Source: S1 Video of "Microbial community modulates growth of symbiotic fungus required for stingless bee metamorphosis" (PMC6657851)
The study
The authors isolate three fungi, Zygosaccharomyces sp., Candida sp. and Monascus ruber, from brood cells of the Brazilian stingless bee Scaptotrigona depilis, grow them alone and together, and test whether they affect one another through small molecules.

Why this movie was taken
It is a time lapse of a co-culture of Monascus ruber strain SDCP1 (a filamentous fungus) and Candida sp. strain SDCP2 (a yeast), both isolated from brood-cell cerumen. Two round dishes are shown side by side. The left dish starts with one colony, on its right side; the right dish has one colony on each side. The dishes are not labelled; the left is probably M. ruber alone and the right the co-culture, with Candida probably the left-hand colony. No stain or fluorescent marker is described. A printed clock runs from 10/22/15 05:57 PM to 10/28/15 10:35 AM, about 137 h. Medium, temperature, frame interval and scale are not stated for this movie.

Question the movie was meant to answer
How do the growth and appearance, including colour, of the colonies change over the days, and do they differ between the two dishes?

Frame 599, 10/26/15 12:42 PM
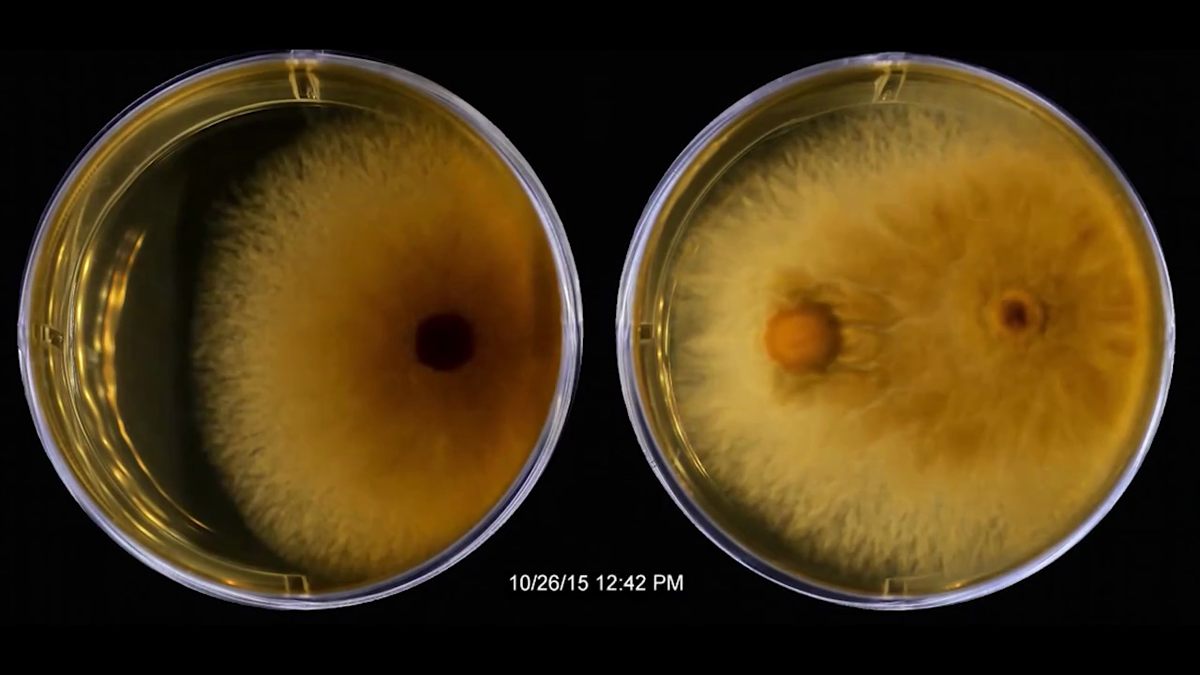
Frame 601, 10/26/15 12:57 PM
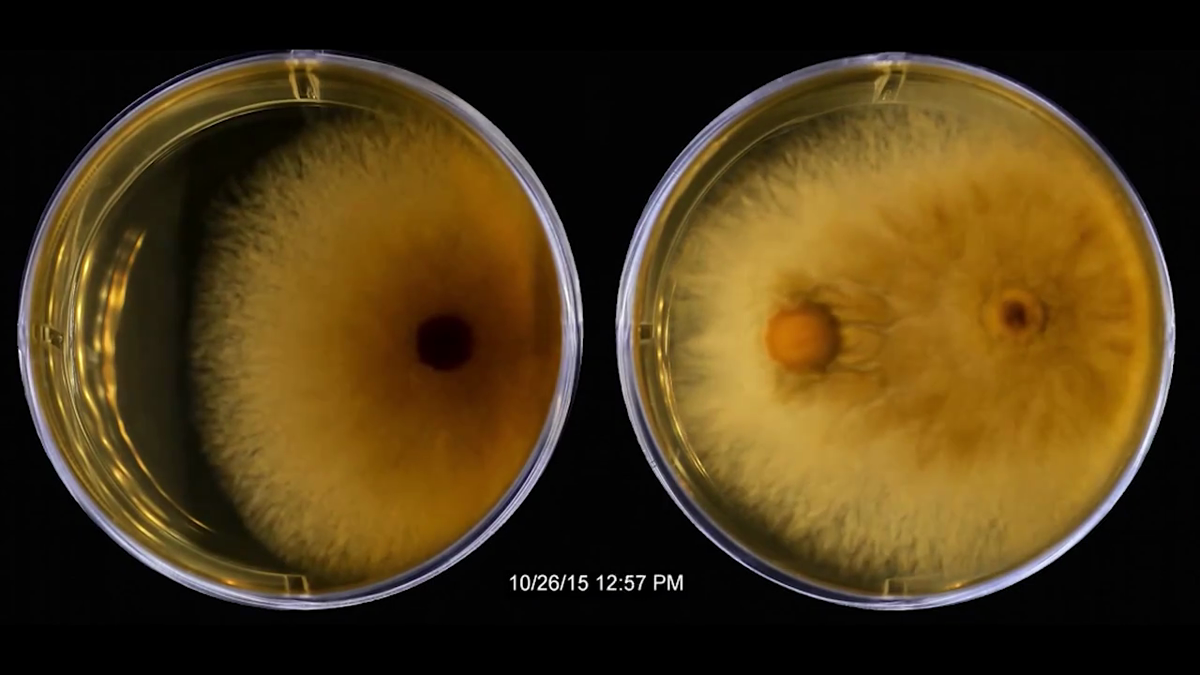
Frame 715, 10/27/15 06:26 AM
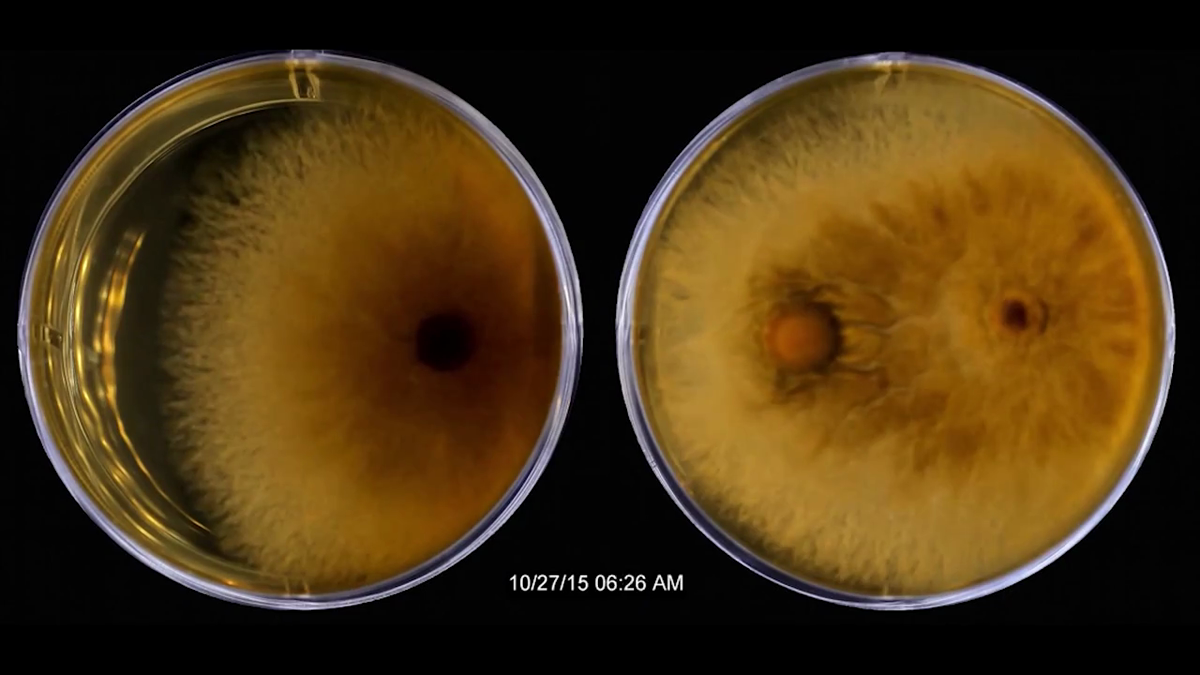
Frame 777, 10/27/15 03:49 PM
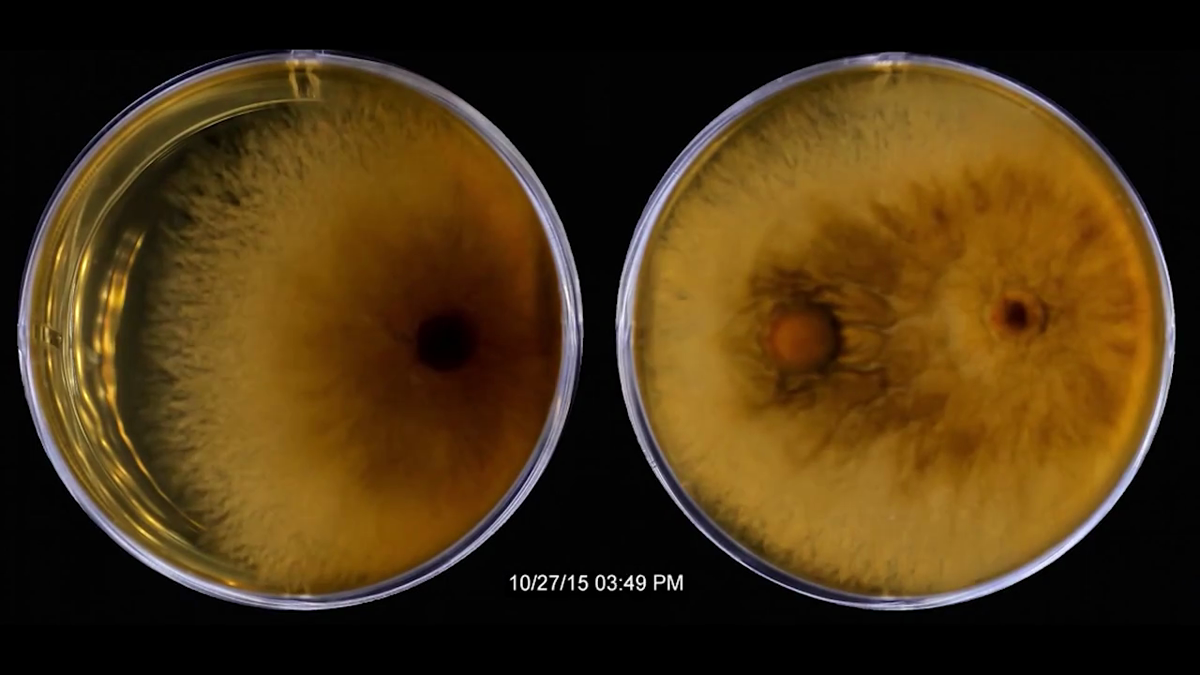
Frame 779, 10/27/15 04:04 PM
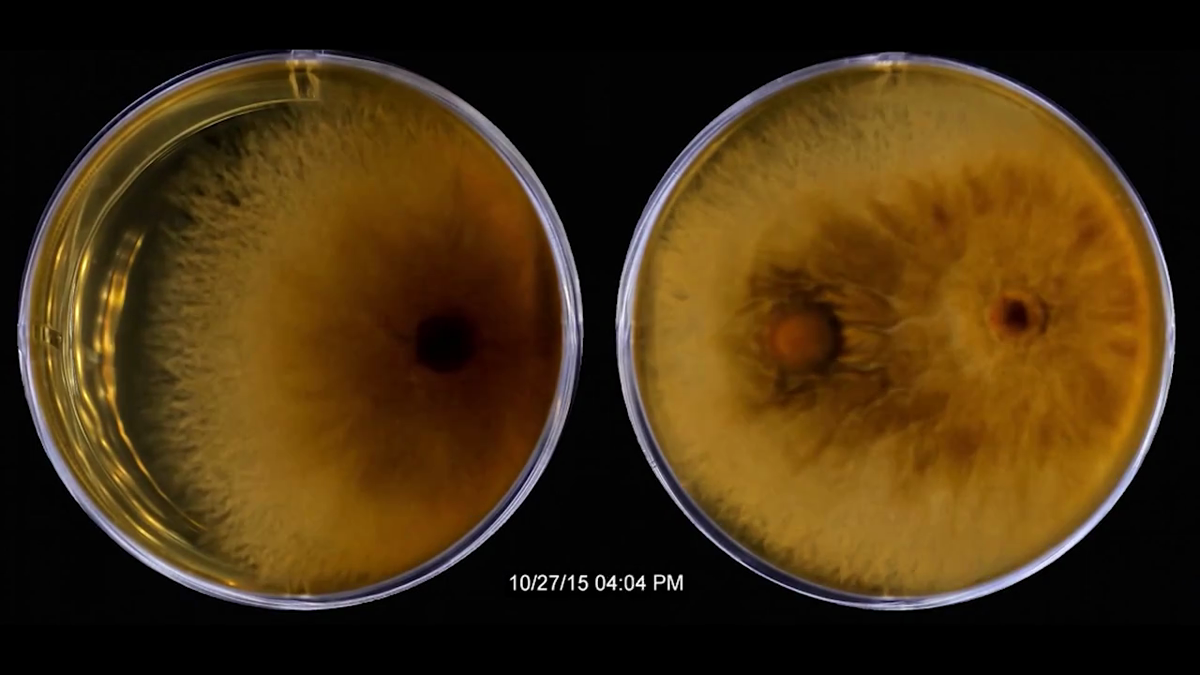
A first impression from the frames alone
Pigment pattern inverts: older mycelium stays pale while mycelium near the yeast becomes darkest. Frames: in the solitary dish darkness falls off outward from the oldest mycelium. In the paired dish a broad pale amber zone persists around the small dark centre, and the darkest broad area is the younger mycelium beside the yeast; even the wall side away from the yeast stays lighter than in the solitary dish. Inference: one uniform inhibitor does not readily explain this. It fits colony-wide suppression combined with local induction, transport of precursors or pigment toward the yeast, or a yeast mass acting as a sink. This reversal of the usual age gradient is more specific than simply less pigment.

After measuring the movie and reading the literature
Mold darkens beside yeast while older parts stall
In the single dish where a mold grew around a yeast colony, the mold's older tissue near its centre almost stopped darkening after about three days while younger tissue beside the yeast became the darkest broad area, unlike the one dish of mold alone, which stayed darkest where it was oldest.

What cannot be tested comes first: there is one dish per condition, no other movie, and no map of pH or pigment. The pattern is measured; its cause is not.

A Monascus colony growing alone shows its age as colour, darkest where oldest: within 150 px of the centre darkness follows tissue age at rho 0.89. In the dish shared with Candida this order breaks on the side facing the yeast. At the end, the ring 45-70 px from the inoculum has green value 78, the younger yeast-facing annulus 36 and the collar beside the yeast 18. By sector, the annulus is darker than the ring in 13 of 24, clearly in 8, all on the yeast-facing side; 7 keep the normal order. In the solo dish none of 19 is inverted. The collar overtakes the ring between 84 and 91 h, as the first reader reported. The tiny core remains darkest, and over the whole dish older tissue is still darker.

The ring was not pale from the start. It darkened, then nearly stalled at 73-84 h in 24 of 24 sectors, against 0 of 24 in the solo dish, some 20-30 h after contact. Collar tissue darkened faster than the fastest solo sector of the zones at 75 px and beyond (12 of 12 sectors), but not faster than solo tissue near its core (1 of 12 at 30-45 px).

The collar was bright before it darkened and follows nearly the solo colour path, so thin mycelium alone fails, though folds and lysis may add. No ring area lightened, so stored pigment was not withdrawn.

I favour local induction by the yeast, and less firmly a yeast-caused slowing of older tissue. Acid from the yeast and amino nitrogen from dying cells could do this, but that is inference and RGB shows no second pigment class. Against a wave of suppression from the yeast, the next zone out did not stall on the yeast-facing side. The two dishes also differed in tint at frame 1, so a dish or nutrient effect on the stall remains open.

The paper captions the movie as pigment stimulation and reports more monascin in liquid co-culture. Its stills (Fig 2, S5) show orange over much of the colony and at the yeast, not this pattern. Visual darkness here is not a measure of monascin. The nearest precedent is M. ruber reddening where it touches A. niger. The contact effect is a new case of that; the paired stall, seen in one dish, I did not find in print.

A decisive test: replicate dishes with live yeast, killed yeast, acid and inert discs, sampled by distance.

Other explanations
1. Dish difference rather than yeast (0.25 for the paler paired dish). For: at frame 1 the solo core is already more orange (R/G 1.29 vs 1.20), agar reads 22/20/9 vs 30/29/18, and the paired front was faster on some sides (135 deg, 230 px: 69 vs 81 h). Against: does not give a yeast-centred collar. It could contribute to the ring stall.
2. Sink or transport of precursor to the yeast (0.15). For: ring stall and collar darkening overlap; stall time rises with angle from the yeast (73-83.5 h, rho 0.61; neighbouring sectors and a 12-h window make the p value unreliable). Against: no ring pixels lightened between 84 and 107 h (0.00), so stored pigment was not withdrawn; the 75-105 px zone facing the yeast did not stall. Inert-disc test not possible here.
3. Optical structure: folds, aerial hyphae, lysis, thickness (0.2 as main cause). For: folded strands between core and yeast; collar slightly less red than solo at equal G (63 vs 70); the published monoculture also has a pale core. Against: colour path. Extract or height measurement is missing.
4. Nutrient depletion or ageing of the old centre in a faster colony (0.25 for the ring stall). For: the stall is near-synchronous around the core, and the outer zone stalls only away from the yeast. Not excluded.
5. Exposure or lid haze (<0.05).

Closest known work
Nearest, opened: PMC8221429, M. ruber M7 with A. niger; the contacted area of the colony became redder, and on CYA the colony went from red to orange. Same: local reddening at contact and a medium-dependent whole-colony colour change. Left as new: a yeast partner on film, the time course, and the stall of the old ring while contact tissue darkens (one dish).
PMC12733441 (opened): M. purpureus with A. niger, orange rather than red colonies; cites Rhodotorula raising pigment. No spatial gradient in passages read.
PMC6657851 (source, opened): yeast raises monascin; no spatial account.
PMC6848812 (opened): high yellow/orange pigment at pH 2.5; red pigments arise from amino compounds. Background.
PMC6308397 (opened): amine chemistry of orange pigments. Background.
PMC10450959 (opened): cites the source work; nothing on colour in passages read.
PMC13208484 (abstract only): orange-brown contact band between two other fungi.

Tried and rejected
- Collar as thin mycelium only: rejected, bright first and on the solo colour path.
- Exposure drift, repeated frames: rejected.
- Fading of the ring: not seen, 0.00 of pixels lighter between 84 and 107 h.
- Inversion all round the colony: rejected, 13 of 24 sectors, strong in 8, normal in 7.
- My earlier claim that the collar darkens faster than any solo zone beyond 60 px: narrowed, since only 7 of 12 sectors beat the fastest solo sector at 45-70 px and 1 of 12 at 30-45 px.
- A suppression wave spreading from the yeast: not supported beyond the inner ring (75-105 px).
- A distinct pigment class in RGB: not shown.

